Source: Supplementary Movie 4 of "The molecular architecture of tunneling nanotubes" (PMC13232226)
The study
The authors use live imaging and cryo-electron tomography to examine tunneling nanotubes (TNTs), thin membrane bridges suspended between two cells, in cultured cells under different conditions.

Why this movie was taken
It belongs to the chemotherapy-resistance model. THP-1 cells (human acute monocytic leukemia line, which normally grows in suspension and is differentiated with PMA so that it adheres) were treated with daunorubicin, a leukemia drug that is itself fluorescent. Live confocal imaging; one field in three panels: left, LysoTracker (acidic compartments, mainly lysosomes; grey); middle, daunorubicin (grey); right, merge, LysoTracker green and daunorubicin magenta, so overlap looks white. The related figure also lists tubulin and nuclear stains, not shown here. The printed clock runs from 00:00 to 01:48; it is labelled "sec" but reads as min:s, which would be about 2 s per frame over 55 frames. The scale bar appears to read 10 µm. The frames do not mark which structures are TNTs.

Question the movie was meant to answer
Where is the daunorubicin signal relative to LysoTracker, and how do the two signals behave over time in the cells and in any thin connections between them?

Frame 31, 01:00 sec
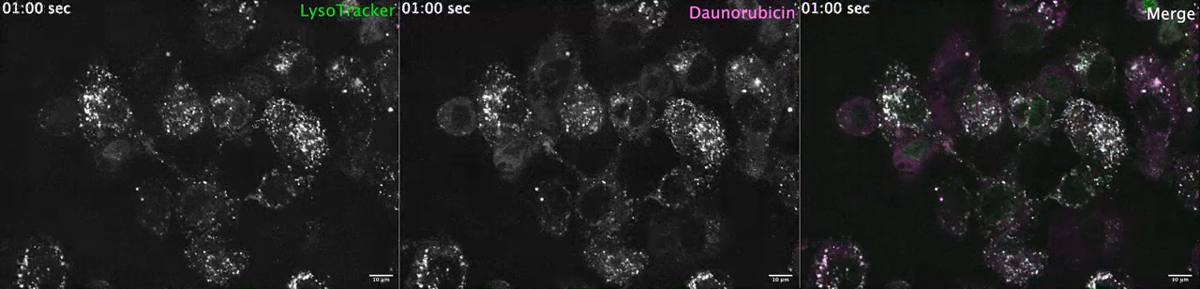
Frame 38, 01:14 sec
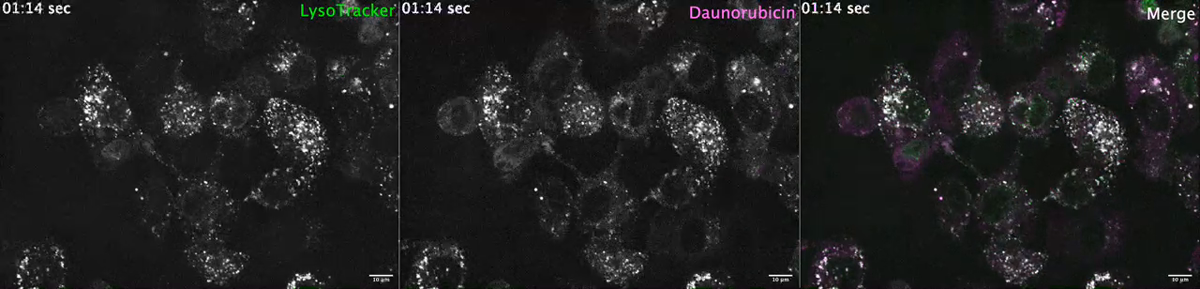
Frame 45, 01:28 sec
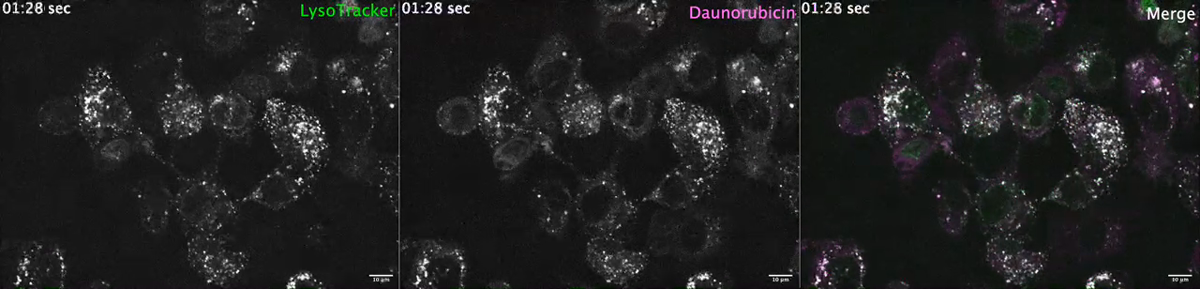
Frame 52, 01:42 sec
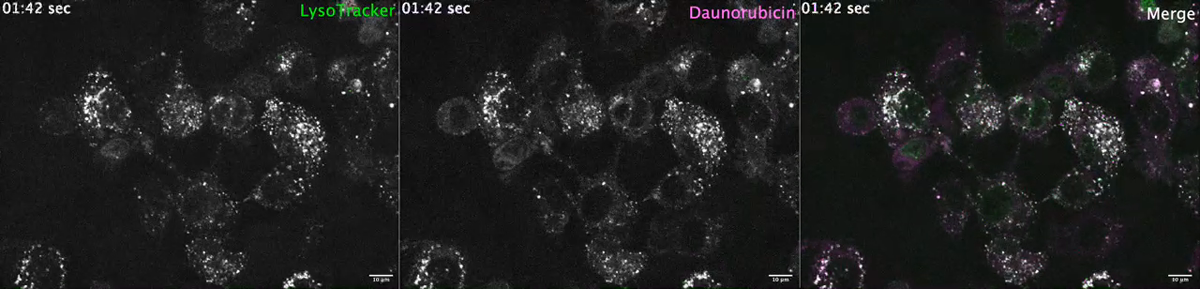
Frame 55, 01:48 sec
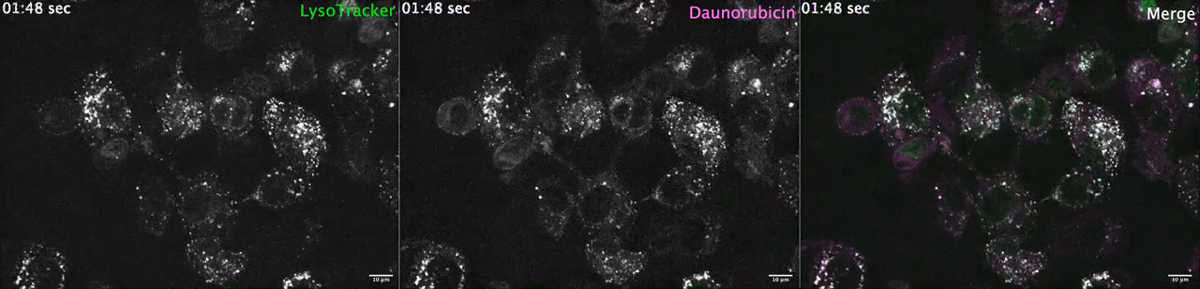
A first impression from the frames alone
One of two paired bright drug compartments disappears for about 15 s and then reappears at nearly the same place. Seen: two bright compartments sit together at the cell's edge through frame 44 (01:26). In every close-up shown from frame 45 to frame 52 only the one farther down remains bright, with at most a dim trace near the lost site. By frame 53 (01:44) two bright spots are back in nearly the original arrangement. The neighbour a few micrometres away stays bright, so a whole-field focus change or laser flicker does not explain it. Inference: the compartment may make a local excursion in depth, run deeper into the cell and return, or be replaced by another compartment at the same docking site. A reversible loss of contents followed by reloading is possible but less likely. The notes do not describe this event.

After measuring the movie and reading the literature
Bright vesicle briefly leaves the imaged slice
One of two bright acidic, drug-containing spots at a cell's edge vanishes in both colours for about 14 seconds and returns, most likely because that part of the cell shifted out of the thin imaged slice and back, although depth was not measured.

This is one event, in one cell of one movie, and the test that would settle its cause, depth, cannot be run because the movie is a single plane.

The cell to the lower left of the candidate nanotube carries two very bright compartments at its edge, visible from the first frame. The first reader saw the upper one vanish at frame 45 and return by frame 53. The pixels agree. Its signal falls by about 80% in a single 2-second step in both the LysoTracker and daunorubicin panels, stays low through frame 50, and climbs back over frames 51 to 55 to about 80% of its former value, at the same place to within about a micrometre. The return is gradual, and the gap is 12 to 14 seconds.

The best clue is the rest of the cell. With both bright spots masked out, the daunorubicin panel shows its three largest frame-to-frame changes at 43-44, 44-45 and 51-52, around the departure and the return. The LysoTracker panel agrees for the departure but not for the return, where the change is ordinary. The typical field tile does not change at these times, so this is not a stage or focus jump, although some adjoining tiles also changed at 44-45. Rigid lateral shifts are under one pixel. The likeliest account is that this part of the cell moved in depth and took the compartment out of the confocal slice, then partly moved back: about 70%.

Several measurements temper this. The loss is abrupt, and one frame later than the first change in the cell. The neighbouring compartment dims by 14-18% in the same frames, but 14% of 113 control spots dim more. The haze at the empty site is broader only in some fits. The cell does not regain its earlier pattern; it is least similar before versus after.

A private excursion in depth of one vesicle is the main rival. Replacement by another vesicle cannot be excluded, since identity is lost for six frames. Leakage and reloading is unlikely: no flash or halo is seen.

None of the three other movies gave a clean repeat, and the search used was unreliable. The passages of the paper read do not mention the event. Endolysosomes are already known to shift in depth, in 15 of 57 tracked runs, so little is new. Separately, Fig. 4a and the movie appear to carry opposite channel labels for this field; which is right is unproven. The disappearance is seen; its cause is inferred, and it is most likely ordinary.

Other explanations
1. Independent run of one compartment in depth or deeper into the cell, then back (about 18%). For: endolysosomes are known to shift in z; A vanishes one frame after the cell starts to change. Against: the cell-wide change at the departure, in both panels; no lateral track seen. Untested: needs z.

2. Loss and replacement by a different vesicle at the same site (about 8%). For: the returning spot is dimmer; identity is lost for 6 frames. Against: same place to within about 1 um, and the pair arrangement is restored; the gradual brightening is in both channels, as refocusing would give. Untestable here.

3. Reversible content or pH loss and reloading (about 3%). For: both dyes are weak bases held by acidity, so both could go together (established knowledge). Against: no flash or spreading halo seen at 44-45; reloading within seconds is implausibly fast (inference); it would not explain the cell-wide change.

4. Global artefact: stage or focus shift, laser flicker, duplicated or spliced frames, compression (about 1%). Against: field median unchanged, frame differences ordinary at 44-45 and 51-52, other bright spots persist. Compression is visible but is unlikely to erase a saturated spot for 6 frames in both panels.

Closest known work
Nearest opened: PMC5482975 (passages), 3D tracking of endolysosomes on microtubules; 15 of 57 active runs shift in z. Same: acidic vesicles moving in depth. Differs: measured in 3D, threshold of 40 nm, along microtubules, no drug; not a full disappearance from a confocal slice. What is left as new here: only one unmeasured instance in a drug-loaded THP-1 cell.

PMC9035719 (not opened; abstract): 3D tracking of endocytic cargos, peripheral regions faster laterally. Same kind of motion, measured properly.

PMC9618187 (passages opened): pitfalls in LysoTracker colocalisation in macrophages. Related caution; the passages read do not report this event.

PMC8774281 (passages opened): large-scale lysosome trajectories; the passages read do not treat focal-plane loss.

PMC13232226, the source paper (passages opened): same movie, event not mentioned.

No paper describing reversible disappearance of a drug-loaded lysosome was found in 7 searches (titles and abstracts only).

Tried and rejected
- Global focus jump or flicker: rejected, median field tile unchanged.
- Duplicate or spliced frames: frame differences ordinary at 44-45 and 51-52; larger ones only at the start and at 29->30.
- Channel-specific pH change: not supported, both panels fall and recover together.
- Lateral escape of A: no new spot of comparable brightness in the cell.
- B's dimming as proof of defocus: downgraded, 14% of 113 control spots dim more.
- A cell that goes away and comes back unchanged: not supported, before-after similarity is the lowest.
- Return-time cell change as a two-channel result: not supported, present in daunorubicin only.
- Tile maps as independent proof: limited, because tiles over this cell contain spots A and B; only the masked measure is used.
- Phase-correlation shifts of the cell were all under 1 px, so lateral rigid motion does not explain the change.
- Gap-and-return search in other movies: contaminated by crowding, and its positive control passed in only one of two channels.
- Nucleus/cytoplasm ratio to decide the channel labels: inconclusive.

